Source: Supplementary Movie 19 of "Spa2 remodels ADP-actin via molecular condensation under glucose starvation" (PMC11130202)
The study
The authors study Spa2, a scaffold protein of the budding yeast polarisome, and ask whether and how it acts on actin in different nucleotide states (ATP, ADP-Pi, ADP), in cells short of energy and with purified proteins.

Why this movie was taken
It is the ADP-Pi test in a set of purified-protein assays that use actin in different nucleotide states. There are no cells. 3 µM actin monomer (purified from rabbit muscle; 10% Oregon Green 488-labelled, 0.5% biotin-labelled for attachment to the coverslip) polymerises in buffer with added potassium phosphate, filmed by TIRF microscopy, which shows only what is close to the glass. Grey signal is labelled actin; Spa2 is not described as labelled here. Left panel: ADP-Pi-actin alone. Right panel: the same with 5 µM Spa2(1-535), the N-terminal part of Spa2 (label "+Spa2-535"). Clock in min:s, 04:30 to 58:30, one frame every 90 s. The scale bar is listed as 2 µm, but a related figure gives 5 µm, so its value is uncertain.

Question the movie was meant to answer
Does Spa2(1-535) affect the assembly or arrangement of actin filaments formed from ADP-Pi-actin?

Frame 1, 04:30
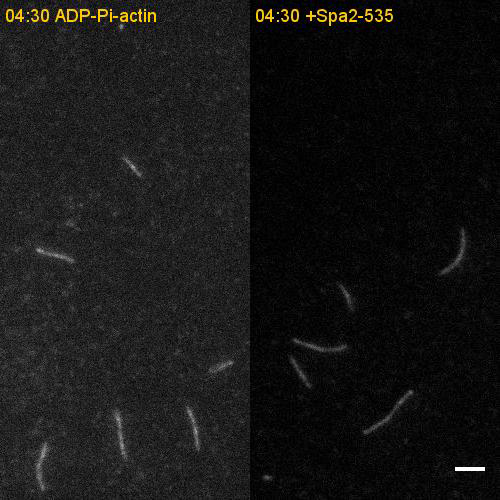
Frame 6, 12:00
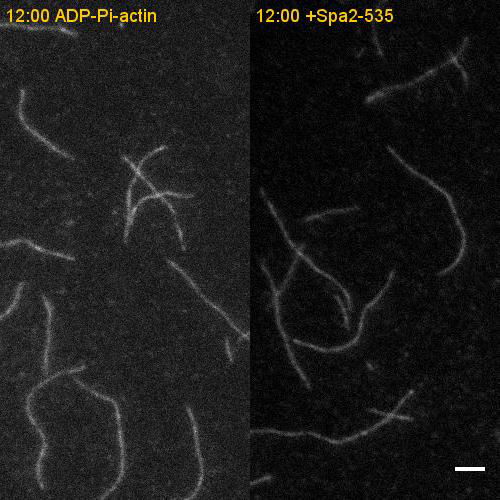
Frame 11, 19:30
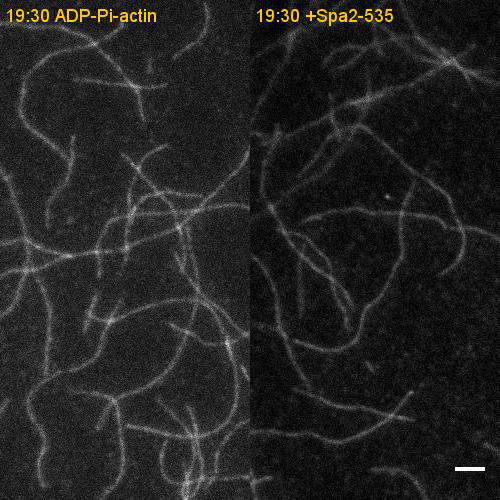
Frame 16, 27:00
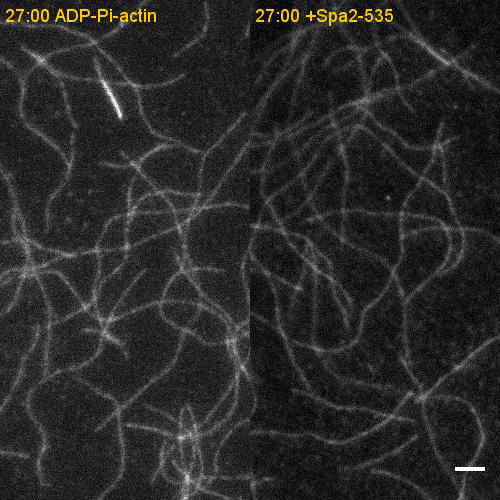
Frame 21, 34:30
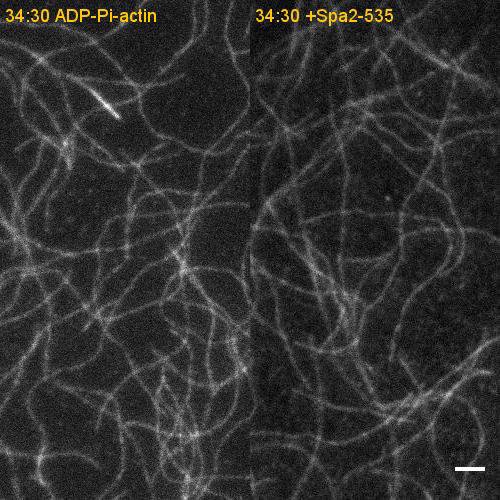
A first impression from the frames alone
Mottled actin haze builds with Spa2(1-535), uneven in space during the middle of the movie. Seen: the gaps between Spa2-reaction filaments change from almost black to mottled grey, while gaps in actin alone do not brighten comparably. Around 33:00 to 40:30 the haze is stronger toward the right side of that field than in its lower left corner. The notes record specks that partly keep their places. Inference: Spa2 adsorbed on glass may hold actin monomers, oligomers or very short filaments, so its effect in this state may fall on non-filamentous actin rather than on bundling. Out-of-focus filaments, focus drift or uneven illumination could also cause it.

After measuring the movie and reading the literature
Actin haze builds between filaments with Spa2
In the one film of this test, the spaces between filaments near the glass steadily fill with a grey, speckled actin glow when the yeast protein fragment Spa2(1-535) is present and hardly do so with actin alone, but similar glow appears in some films without the fragment, so its cause is unknown.

What is missing comes first. The film has one field with 5 uM Spa2(1-535) and one without; Spa2 is not imaged, nothing is washed out or refocused, and no replicate exists. The cause of the haze therefore cannot be told.

What is seen is real. In that one Spa2 field the spaces between filaments brighten steadily from 6.7 to 50.8 grey levels, against 33.5 to 39.6 with actin alone. Places that never come within 10 pixels of a detected filament show the same. At equal brightness both panels have equal noise, so contrast settings do not explain it, and constant filament width rules out focus drift. Visible filaments are fewer than in the control and level off while haze continues.

The mottle is partly confirmed. Texture grows in 2 of 2 filament-free Spa2 patches; of 3 control patches one stays flat, one is flat until its last sample, and one rises. Bright specks multiply with Spa2 and become fewer alone, but they persist equally well in both, turn over within about 18 minutes, stop multiplying before the haze stops, and make up about a tenth of its level. The reported unevenness did not hold: at 40:30 only one of three right-hand regions was brighter than the lower left.

Other films pull both ways. In 2 of 2 long 5 uM series, ATP- and ADP-actin, haze is greater with fragments containing the actin-binding region 281-535 and not with 1-281. Yet in Movie 14, ADP-Pi-actin alone gains 30 levels in ten minutes, and its mottle grows more than with 10 nM Spa2. Movie 18 mottle is about equal with and without Spa2(1-535). This comes close to the first reader's own condition for refuting the finding. In Movie 16 haze falls as filaments are swept into bundles, which favours blurred filaments.

Capture of actin on the glass by Spa2 remains possible. The reaction started from ADP-actin monomers with phosphate added, and Spa2(1-535) binds ADP-monomers. But ATP-actin, whose monomers it does not bind, also hazes more. The Spa2 field also starts much darker than the control at matched gain, so illumination depth may differ between the two fields.

Supplementary Fig. 5g prints the darkening background without comment. N-WASP surface condensates that take up actin are the nearest known idea. What is left as new is a measured, unremarked difference between two fields. A two-colour repeat with labelled Spa2, wash-out and matched TIRF angle would decide it.

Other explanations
1. First reader's reading: Spa2 on glass holds actin monomers, oligomers or stubs (about 35%). For: specks multiply with Spa2 and become fewer alone in this movie; greater haze only with 5 uM fragments containing residues 281-535 in Movies 16 and 18; late mottle in Movie 16; the reaction started from ADP-actin monomers plus phosphate, and Spa2(1-535) binds ADP-monomer, Kd 0.52 uM. Against: ATP-actin, whose monomer shows no Spa2 binding, also hazes more; mottle arises without Spa2 in Movies 14 and 18; specks explain only about a tenth of the level; speck persistence is equal in the control; Spa2 is unseen.
2. Difference or drift in illumination angle between two separately filmed fields (about 20%). For: at matched gain the Spa2 field starts far darker than the control (6.7 vs 33.5), although both hold 3 uM actin; in Movie 18 the panels start nearly level (52-61), so the dark start is not a general Spa2 effect. Isolated filament amplitude falls in both panels (78 -> 37 Spa2, 64 -> 36 alone). Against: from frame 13 amplitude (40 -> 37) and width with Spa2 are steady.
3. Spa2-independent capture on the streptavidin-biotin surface (about 5%). For: specks exist in the control. Against: there they do not multiply.
4. Display rescaling, focus loss, repeated frames: rejected.

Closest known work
Nearest opened: PMC11130202 (source), whose Supplementary Fig. 5g already prints the darkening background unremarked, and which reports ADP-monomer binding, nucleation and condensation by Spa2(1-535). PMC11648614 (passages opened): N-WASP condenses on lipid bilayers and actin partitions into the condensates; same idea of a condensing protein gathering actin at a surface, but a different protein, a lipid surface and labelled protein. PMC6838200 (passages opened): Spa2-Aip5 condensation, similar PEG-glass TIRF assay; no gap haze in the passages read. Searches 31-34, 36, 40 gave no closer paper (titles and abstract openings only). Left as new: only the measurement that gaps brighten and specks multiply in this one Spa2 field; no mechanism.

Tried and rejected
Display rescaling: rejected by noise against level. Focus drift: rejected by constant width. Identical frames: none. Right-versus-lower-left gradient: not supported. A frame-37 regional ranking in my first draft is withdrawn, because its mask came from frames 19-26 and later filaments could enter it. Speck persistence as evidence for Spa2: withdrawn, since the control's specks persist equally. Near-independence from filament distance: narrowed, since a gradient of about 10 levels appears late. Movie 17 as a wash-out test: unusable, deconvolved. Shifted-texture control near zero, so the texture signal is not a filter artefact.

